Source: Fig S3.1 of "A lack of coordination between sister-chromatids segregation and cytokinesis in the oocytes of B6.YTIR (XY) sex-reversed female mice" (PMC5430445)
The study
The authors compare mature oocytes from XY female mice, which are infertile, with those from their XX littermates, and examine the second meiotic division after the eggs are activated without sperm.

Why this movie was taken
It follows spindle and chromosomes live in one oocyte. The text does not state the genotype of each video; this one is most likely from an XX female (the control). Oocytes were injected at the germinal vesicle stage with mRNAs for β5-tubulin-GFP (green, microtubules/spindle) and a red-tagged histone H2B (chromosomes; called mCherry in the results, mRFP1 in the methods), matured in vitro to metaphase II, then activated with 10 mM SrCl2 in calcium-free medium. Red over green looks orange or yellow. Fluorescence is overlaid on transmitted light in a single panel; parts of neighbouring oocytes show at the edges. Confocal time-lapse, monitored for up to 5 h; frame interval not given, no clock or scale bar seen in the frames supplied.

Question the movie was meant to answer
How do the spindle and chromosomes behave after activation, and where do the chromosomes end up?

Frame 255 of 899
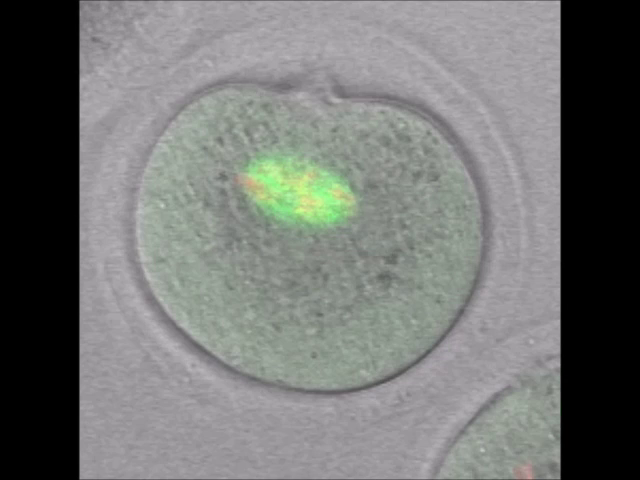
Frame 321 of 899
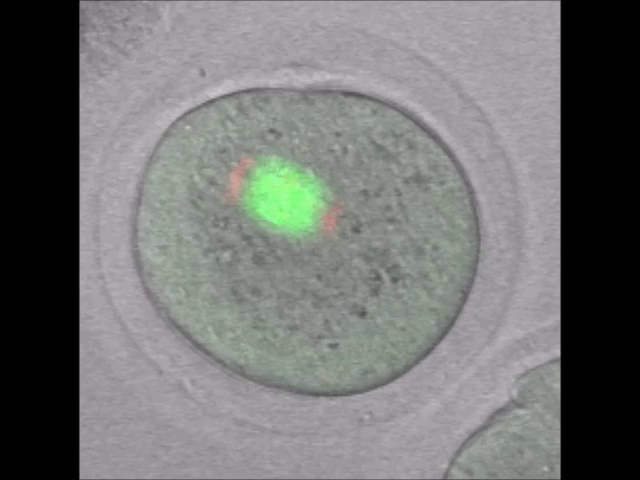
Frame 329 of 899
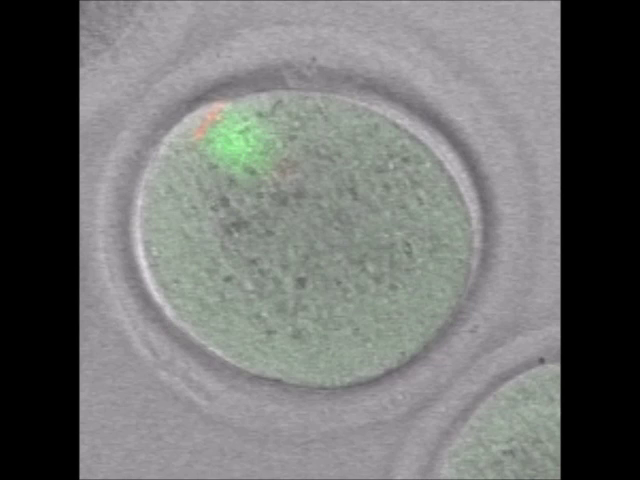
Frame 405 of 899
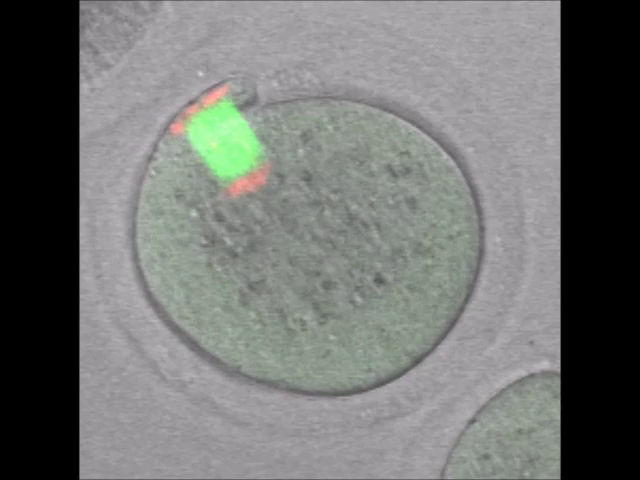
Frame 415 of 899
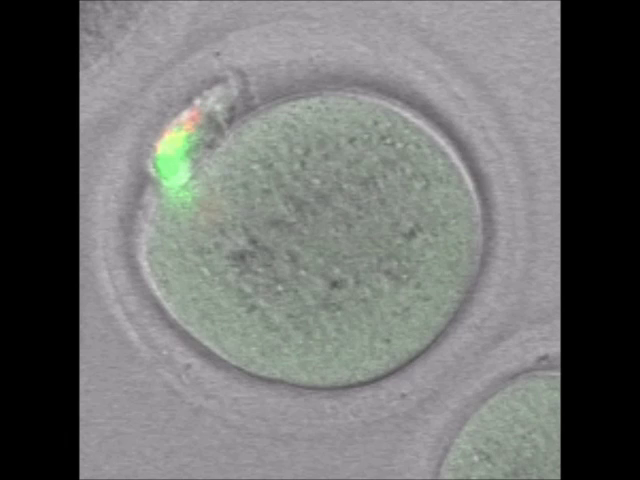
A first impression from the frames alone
The spindle becomes perpendicular to the cortex mainly by sliding end-first to a new stretch of cortex; the set already nearer the surface leads. Seen: the spindle keeps nearly the same in-plane tilt between 306/321 and 329, yet changes from lying parallel to the nearest old cortex to meeting the cortex end-on. Larger turning comes only later (357-433). At 306 the leading chromatid set already lies clearly further from the egg's centre than the other set. Known: in mouse eggs the parallel-to-perpendicular change is usually described as rotation while anchored. Inference: an axial tug-of-war between two chromatin-to-cortex attractions, won by the closer set, could orient the spindle without pivoting and decide which chromatids are discarded.

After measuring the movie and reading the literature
Egg spindle drifts inward, then returns leading-set first
In one activated mouse egg (1 of 1 that could be tested in normal XX females) the dividing spindle left the surface and came back, with its already nearer chromosome set in front, its final upright position owing roughly half to turning and half to its change of place.

First, what could not be shown. This is one egg and one return step. Whether the nearer chromatid set generally wins needs many eggs; the single other measurable anaphase, an XY egg, went against it: its nearer set (about 102 versus 167 px) was not expelled. That egg's genotype loses cortical polarity, so it limits the idea without testing it in XX eggs. A full pivot between samples, calibrated 3D tilt, and any cause also remain untested.

The movie is not a plain time series. Its 96 images are Z-slices played within each time point. Frames 306 and 321 are one moment and 329-365 the next, about 10 min later by matching Fig. 6 (inferred).

What is seen: the spindle leaves the surface beneath an indentation, separates its chromatids inside, and next appears at the upper-left cortex. The leading set was already nearer at two successive time points, 85-89 versus 118-122 px, then 76-84 versus 122-125 px, with two outline definitions. The in-plane axis turned only about 8 deg during the return, as the first reader said.

What changes in the reading: the motion is not along the spindle axis. It follows the egg radius and lies 22-32 deg off the axis, with 30-41 px of sideways movement. The pair looks shorter afterwards and its trailing set sits in later slices, which suggests a tilt the reader could not see, up to 29 deg if length was constant. A clear 25 deg turn almost in place follows. From 80 to 130 min, turning supplies about 40-50% of the reorientation in projection, depending on how the cortex is drawn. So 'mainly by sliding' is too strong; 'both, in similar measure' fits.

Whole-egg drift is excluded. A texture test for egg rotation was uninformative, but in-plane rotation cannot carry a spindle outward along a radius.

Most of the idea is in print. PMC8448345 reports attraction of both sets to the cortex against furrow contraction, with the expelled set nearer beforehand in 76.4% of eggs. PMC6168559 shows meiosis I anaphase spindles propelled to the nearest cortex. The source paper says the XX spindle moved away, returned and expelled a set, and pictures it in Fig. 6, without distances or angles.

What is left is a small new case: a spindle in an untreated XX egg that relocated inward yet was recovered, nearer set first. Fast 3D imaging with actin in many XX eggs would test whether this is more than one egg's accident.

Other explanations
1. Pushing from behind by cytoplasmic actin after anaphase onset (PMC6168559, a check, meiosis I). For: fast outward move after anaphase, leading end toward the cortex. Against: shown in meiosis I. Not distinguishable here; about 35%, can coexist with attraction.
2. Turning hidden in Z or between samples. For: foreshortening and slice shift. Some hidden tilt is likely (about 60%). A complete pivot that returned to the same in-plane angle is unlikely (under 10%) but untested at 10-min sampling.
3. Whole-egg movement. Drift is excluded by the outline. In-plane egg rotation cannot make a radial outward move of about 78 px, and the cortical mark stays near the top. Out-of-plane roll is not tested: texture correlation was uninformative. About 5%.
4. Slice artefact. The first reader compared the last slice of one stack (321) with the first of the next (329). The displacement survives comparison of in-focus slices 311-319 and 349-355.
5. IVM, tagged histone/tubulin or imaging stress. The authors offer these for sluggish movement. It could explain why the spindle left the cortex; untested.

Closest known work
Nearest: PMC8448345 (opened). Same: activated mouse MII eggs, both sets attracted to the cortex against furrow contraction, and the expelled set tended to be nearer beforehand (76.4%; live 3D tracking). Differs: rotation at the cortex; spindles relocating centrally under Cdc42 inhibition gave no polar body. Left as new: an untreated XX egg whose spindle relocated inward and still came back and expelled a set.
PMC6168559 (opened): post-anaphase migration to the nearest cortex that compensates for failed earlier migration; differs: meiosis I, actin pushing.
PMC3179692 (opened): SrCl2-activated MII eggs, unilateral furrow and cap protrusion rotate the spindle; differs: cortical spindle.
PMC7341875 (opened): spindle speed rises after anaphase onset in meiosis I.
PMC5430445 (source, opened): describes departure and return in words.
The 2020 Wang study on flow-driven rotation: not opened, known only as cited within PMC8448345.

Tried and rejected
Frames as even time steps: rejected, interleaved Z-slices. Stage drift: rejected. Pure axial sliding: rejected, motion is radial and 22-32 deg off axis. 'Mainly sliding': not robust to outline definition. Unchanged tilt: doubtful. Texture test of egg rotation: control worked, cross-step result uninformative. 'Nearer set wins' as a rule: 1 of 1 XX egg for, 1 of 1 measurable XY egg against. Needed but impossible here: faster sampling, calibrated Z, more XX eggs, actin/flow imaging, needle or flow perturbation. Literature searches for a detached MII spindle that returns gave no direct match, which is weak evidence.

